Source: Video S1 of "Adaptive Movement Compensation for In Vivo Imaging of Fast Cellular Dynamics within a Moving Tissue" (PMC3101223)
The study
The authors built an optical device for a video-rate two-photon microscope. It monitors the tissue surface with a reflected 785 nm beam and drives a piezo carrying the objective, with the aim of keeping the objective-to-tissue distance constant. They test it on the exposed spinal cord of living, anaesthetised adult rats, a tissue subject to breathing movement.

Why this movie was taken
It is a test of the device in the living animal. It shows superficial dorsal horn (lamina I) neurons in the lumbar cord, bulk-loaded with Calcein, a structural dye that marks cells and does not report calcium. Single grey-scale panel, background-corrected. The label at the bottom reads "Movement Compensation" OFF or ON; it is OFF in the first frame and ON in the last. Recorded at 30 frames per second; the related figure averages 5 raw frames per image. The printed clock runs from 0.00 to 11.80 s over 60 frames, about 0.2 s apart. Scale bar 10 µm.

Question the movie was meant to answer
How does the imaged field behave over time with the compensation off and with it on?

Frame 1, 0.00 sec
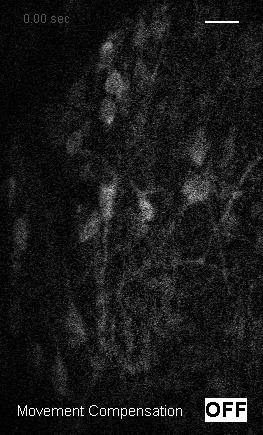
These are cells of lamina I, the outermost layer of the spinal dorsal horn, where in general small-diameter sensory fibres deliver pain, itch and temperature signals to local interneurons and projection neurons. Calcein fills cell bodies and processes, so its brightness here reports dye content and position relative to the focal plane, not firing. It also cannot by itself separate neurons from any glia that took it up.

The living cord is not mechanically still: breathing, and probably the arterial pulse, shift it within the vertebral canal. A two-photon section is only a few micrometres thick, comparable to these somata, so a small rise or fall of the cord would bring different cells into view. The experiment asks whether holding the objective at a constant distance from the surface keeps the same cells in the section.

With compensation off, the plane now cuts through a scatter of somata roughly 5–8 µm wide, many elongated along a shared axis, probably the rostrocaudal one. One soma lies in line with a long, thin process, and a smaller cell nearby gives off short branches, which supports a neuronal identity. Fainter cells probably lie partly out of plane or took up less dye. One frame cannot reveal the breathing phase.

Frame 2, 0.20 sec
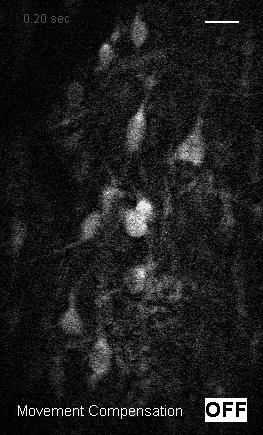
The cord has shifted along the optical axis, so the section now cuts a different level of the superficial dorsal horn after only 0.2 s. Two somata near the upper edge of the group and the long process below the central soma have dropped out. A spindle-shaped cell with a tapering process has appeared, a vague profile beside it has resolved into a triangular soma, and a bright pair of touching cell bodies now lies at the centre.

Neurons cannot migrate or load dye this fast. Several cells also stay within about 2 µm of their former positions, so the motion is mainly in depth rather than sideways. Exchanging whole somata implies a shift of several micrometres, probably part of a breath, though its direction cannot be read. The brightening therefore reflects focus, not activity.

Fusiform and pyramidal somata are described in lamina I in other work; these outlines fit, but one section cannot classify them.

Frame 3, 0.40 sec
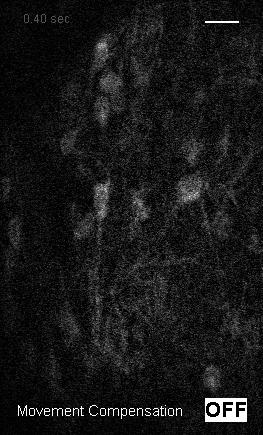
The cord has turned and come back in depth, so after another 0.2 s the section lies close to the level first seen at 0.00 s. The spindle-shaped neuron and the bright touching pair have gone, apart from an irregular patch that is probably the edge of the pair. The triangular soma has shrunk to a faint profile at the same spot, as expected if the plane now grazes its margin. The rounded soma about 12 µm away and the elongated soma with its long, thin process have returned rather than appeared, since both were present at 0.00 s. One small soma far below them is new, so the plane has probably gone slightly past that first level.

The match to 0.00 s is not exact sideways: the whole field sits about 1.8 µm to one side, by nearly the same amount everywhere. The cord therefore shifts across the optical axis as well as along it.

The overall dimming probably means that fewer well-loaded somata lie in this plane; Calcein gives no evidence of reduced activity. A reversal within 0.4 s fits a breathing cycle of about a second: in other work, anaesthetised rats breathed at 50–55 per minute spontaneously, or were ventilated at 66 (PMC8822685).

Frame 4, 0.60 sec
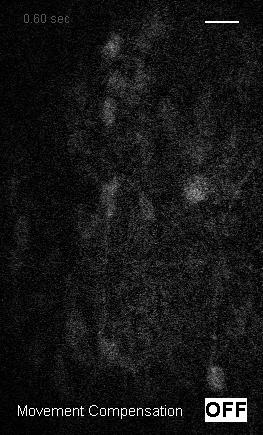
The cord is sliding back sideways while its depth changes less than before, so the section holds largely the same lamina I cells instead of exchanging them. The rounded soma, the elongated soma with its process and the cells above it all remain, displaced the same way by about 2 µm, across the shared cell axis. The displacement is equal to within about 0.2 µm in widely separated parts of the field, so the tissue moves as a block, with no sign here of rotation or strain.

This slide opposes the roughly 1.5 µm sideways shift of the previous step, so the cord may follow a loop, out by one path and back by another. The depth has also changed: the long process and several somata have faded, the triangular soma has almost gone, and a faint thread now leads toward the lowest soma, possibly its process.

A turning point of the breath probably lies between 0.40 and 0.60 s. If each displayed image averages five raw frames, as in the related figure, it blends about 0.17 s of motion, so the modest turnover of cells need not mean that the cord was slow. Sideways motion now matters too, and holding the objective-to-surface distance constant would not directly correct it.

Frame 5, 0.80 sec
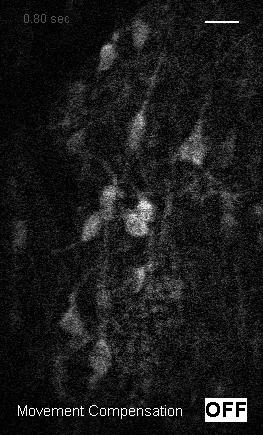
The cord has reversed in depth and carried the section back close to the level seen at 0.20 s. The same recognisable group has returned: the spindle-shaped soma with its tapering process, the triangular soma and the bright touching pair. The rounded soma and the lowest soma have meanwhile dropped out. The rounded cell lay about 12 µm from where the triangular one now sits, so these are two neurons at different depths, not one changing shape.

This supports a turning point between 0.40 and 0.60 s. The tissue moves elastically, out and back, as breathing would produce, and about 0.6 s separates the two visits to this level, although one return does not fix the period.

The sideways excursion has been undone as well: the group lies within about 0.3 µm of its places at 0.20 s. The elongated soma near the centre and its long process persist, probably because they span several levels. The brighter field reflects better-filled somata coming into focus, with processes that support a neuronal identity.

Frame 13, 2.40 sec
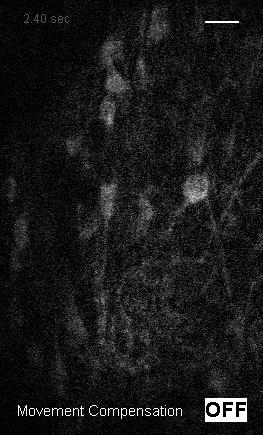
The cord is still cycling between the same levels of lamina I, with no lasting change in the tissue. One full excursion came soon after 0.80 s: by 1.20 s the section had passed the rounded soma to a level where a low-lying soma trailed a process roughly 50 µm long, which supports the thread suspected at 0.60 s. By 1.60–1.80 s the spindle-shaped soma, triangular soma and touching pair were back, within about 1 µm of their places at 0.80 s, so the cord springs back elastically with little drift. It then swept past the rounded soma again, reached the far level at 2.20 s, and is now partway back.

The far level at 1.20 and 2.20 s, and the near level at 0.80 and about 1.70 s, give a cycle of about 0.9–1 s. That is a plausible breathing rate for an anaesthetised rat and too slow for its heartbeat, about 330 per minute in one study (PMC8822685). The cord keeps moving through the cycle, with no long pause visible at either end.

The rounded soma, about 7 µm wide, shows at least two processes, supporting a multipolar neuron. A faint profile at the triangular soma's position lies beside it in the same image, reinforcing that these are separate cells.

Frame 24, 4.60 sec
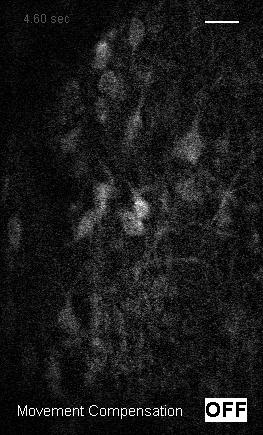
The cord is still moving elastically, and breathing probably remains the driver, with no lasting change in these lamina I cells. With compensation off, two more excursions have passed. The spindle-shaped soma, triangular soma and bright touching pair were in section at 2.60, 3.60 and 4.40 s. Between those times the section reached the low-lying soma and its long process, at 3.00 and again at 4.00 s. By 4.60 s the near-level cells are dimming as the rounded soma faintly reappears, so the cord is already leaving again. Successive visits to each level confirm a cycle of about 0.9 s.

The cord also follows a loop: cells cut at a similar depth lie about 1.8 µm apart sideways on the outward and return passes. The offset is nearly the same in widely separated parts of the field and repeats in each breath, so it belongs to the whole block of tissue in relation to the objective, not to tilted individual cells. A depth correction alone might leave that residual.

The triangular and rounded somata again share one image about 13 µm apart. If each image averages about 0.17 s it may blend two depths, but that distance far exceeds the sideways motion, so they are separate cells.

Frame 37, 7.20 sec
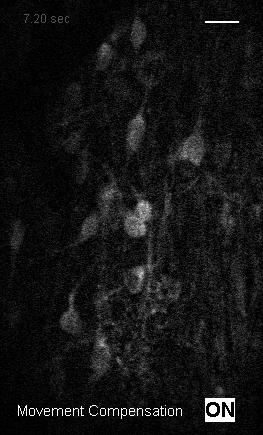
The cord is still breathing, but from 6.00 s the compensated objective follows most of that motion, so the section stays with one set of lamina I cells. Until then nothing had changed: uncompensated excursions reached the low-lying soma at 4.80 and 5.80 s, with the touching pair in section at 5.40 s. Through 6.00–7.20 s, more than one breath, the spindle-shaped soma, triangular soma and touching pair all persist, whereas uncompensated motion exchanged such groups within 0.2–0.4 s.

With less movement smearing each image, the neurons show finer anatomy: the triangular soma has an upper process and fine basal branches, a pear-shaped soma carries a curved process, and thin processes run past the pair, probably dendrites or axons. The pair is about a third dimmer than before although well held, and image noise fell by a similar fraction, so this is probably image scaling, not dye loss.

Tracking is not perfect. The soma below the pair varies between a bright edge and a rounded, dim-centred profile, suggesting a residual depth shift of perhaps 1–2 µm. Sideways, the field stays within about 0.3 µm, so the 1.8 µm loop is not seen. Tilted cells cannot explain its loss, because the whole field shared it. Either sideways motion became smaller, or the images were aligned before display.

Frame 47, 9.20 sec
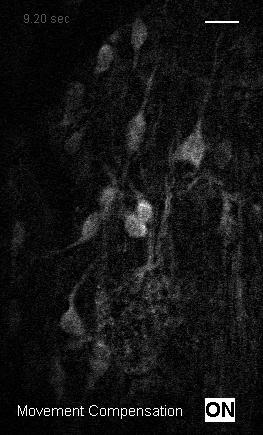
The cord is still breathing, and the compensated objective follows most of that motion, so the same lamina I cells remain in the section about two breaths later. The spindle-shaped soma, triangular soma and touching pair keep their places with no slow drift or lasting tissue change. The whole field sways sideways by only about 0.3 µm, but it does so about every 0.9 s, matching the uncompensated cycle. This tiny sway suggests that the breathing rhythm continued and was not simply absent.

A small depth error persists. The soma below the pair is weak through 8.00–8.60 s, is cut again at 8.80–9.00 s, and gives way by 9.20 s to two thin processes converging over its place. Its comings and goings are too irregular to give a period on their own, though uncorrected breathing is the likeliest cause. Losing most of a soma suggests a few micrometres, somewhat more than my earlier 1–2 µm.

At this level the neurons' processes lie more fully in plane: the triangular soma's upper process runs about 25 µm, and the spindle-shaped soma's about 14 µm. The converging pair may be dendrites of the lost soma, but could merely pass over it. These processes came into focus; they did not grow.

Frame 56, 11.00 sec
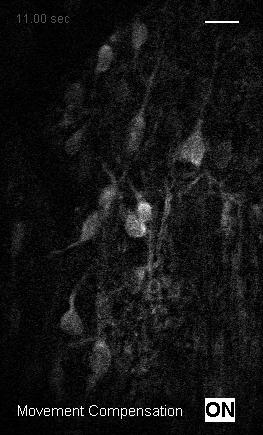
The cord is still breathing beneath an objective that follows most of its motion, and two breaths later the section holds the same lamina I neurons. The spindle-shaped soma, triangular soma and touching pair keep their places, with the same sideways sway of about 0.3 µm and no lasting change in the tissue.

The residual depth error is uneven from breath to breath. The soma below the pair is nearly lost at 10.00 s, much as at 9.20 s, but stays at least partly in plane from 10.20 to 11.00 s. Over that last stretch the fine processes beside the pair fade at 10.40 s, partly return at 10.60 s, fade again with the triangular soma's basal branches by 10.80 s, and are back at 11.00 s. Imperfect tracking of each breath, or a contribution from the arterial pulse, could produce this; sampling every 0.2 s cannot separate them.

The error is probably about 1–2 µm when the soma below the pair remains, and somewhat more when it is lost. At 11.00 s one cell of the pair again shows a process about 8 µm long, as it did at 10.00 s, supporting a neuronal identity. The spindle-shaped soma is dimmer than at 9.20 s and the lowest soma clearer, perhaps because cells at slightly different depths are being cut.

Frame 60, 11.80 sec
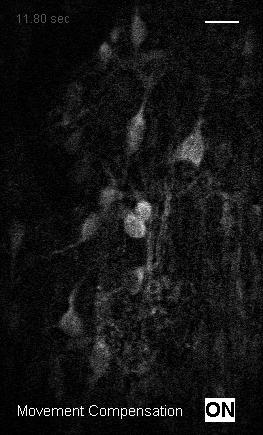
The cord is still breathing, and the compensated section holds the same lamina I neurons to the end, with one small residual depth shift. From 11.00 to 11.60 s little changes: the triangular soma keeps its basal branches, and the smaller cell of the pair keeps its process. By 11.80 s both have faded and the triangular soma's upper process looks shorter, while all these cell bodies remain. Fine processes are thinner than the section, so they leave focus before somata do; they have not retracted.

A similar fading came at 10.80 s, so an error repeating roughly once per breath remains plausible. Central cells stay within about 0.3 µm of their places, but the two uppermost somata shift gradually by about 1.3 µm along their length between 11.00 and 11.80 s. They have made and undone similar shifts before, so they are probably tilted cells cut at slightly different depths, and lasting local strain is unlikely. The spindle-shaped soma is again clearer and the lowest soma no brighter, which fits cells lying at different depths.

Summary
Lamina I neurons are packed at several depths just beneath the cord surface, and the living cord carries them through a thin optical section. With compensation off, the cord moved elastically and repeatedly exchanged the cells in view. The spindle-shaped, triangular and touching-pair cells alternated with the rounded multipolar soma and deeper or shallower neighbours, often within 0.2–0.4 s. The touching pair appeared seven times in the first 6 s, at a steady cycle of about 0.9 s after a shorter first one, or about 67 per minute. Breathing is the probable driver, though it was not recorded: rats in another study were ventilated at 66 per minute, with hearts beating about 330 per minute (PMC8822685). At matched depth, the whole field also lay about 1.8 µm apart sideways on the outward and return passes.

From 6.00 s the same neurons stayed in section until 11.80 s, and their fine processes became traceable. Small depth errors remained, because processes and the soma below the pair faded and returned. A sideways sway of only about 0.3 µm kept the same 0.9 s rhythm, so breathing probably continued. Calcein reports none of this as activity, and no neuron visibly grew, retracted or migrated.

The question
The movie answers this clearly for focus in this field, and partly for the method in general. Uncompensated, the section changes cells cyclically: compare 0.20, 1.20 and 2.40 s, and the interrupted pair signal before 6.00 s. Compensated, the pair gives a continuous signal, and 9.20 and 11.80 s hold the same main somata. The field stays within about 0.3 µm sideways; the residual depth error is probably a few micrometres at most, estimated from which structures leave focus.

The limits are one off-to-on sequence with no return to off, no breathing trace, and images only every 0.2 s, each averaged over about 0.17 s if processed like the related figure. The compensated half is also dimmer and less noisy, probably from image scaling, so brightness should not be compared across the switch. The movie cannot show how much faster motion remains, whether breathing had the same depth in both halves, or whether the images were aligned sideways before display.

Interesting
First, many somata and processes share one axis, and spindle-shaped, triangular and multipolar outlines lie together. Rostrocaudal organisation of mixed lamina I classes could explain this. The triangular profile covers only about 45 µm² in one section, whereas lamina I projection neurons labelled from the brainstem but lacking the NK1 receptor measured 137–1129 µm² in other work (PMC2784948), so a small interneuron is likelier unless the section misses its widest part. I am confident of the alignment, but not of the classes or anatomical direction. Image stacks with retrograde labelling and NK1 receptor staining would test it.

Second, the touching pair are bright, round and only about 5–6 µm wide, and the smaller one shows a short process in several compensated images. They could be small neurons, glia or one of each, and their brightness may reflect dye uptake. My confidence in their identity is low. Sulforhodamine 101 in vivo, then NeuN and glial staining of the same cells, would tell.

Third, the uncompensated field followed different sideways paths out and back, by nearly the same amount everywhere, so the cord probably moved as a block and tilted cells are not the cause. Confidence in the loop is high. Why it shrank under compensation, which corrects only depth, is unknown. The two uppermost cells shifted repeatedly by about 1.3 µm along their length, which tilted somata cut at new depths could explain. Fast volumetric imaging of unaligned frames, with airway and ECG recordings, would separate these.

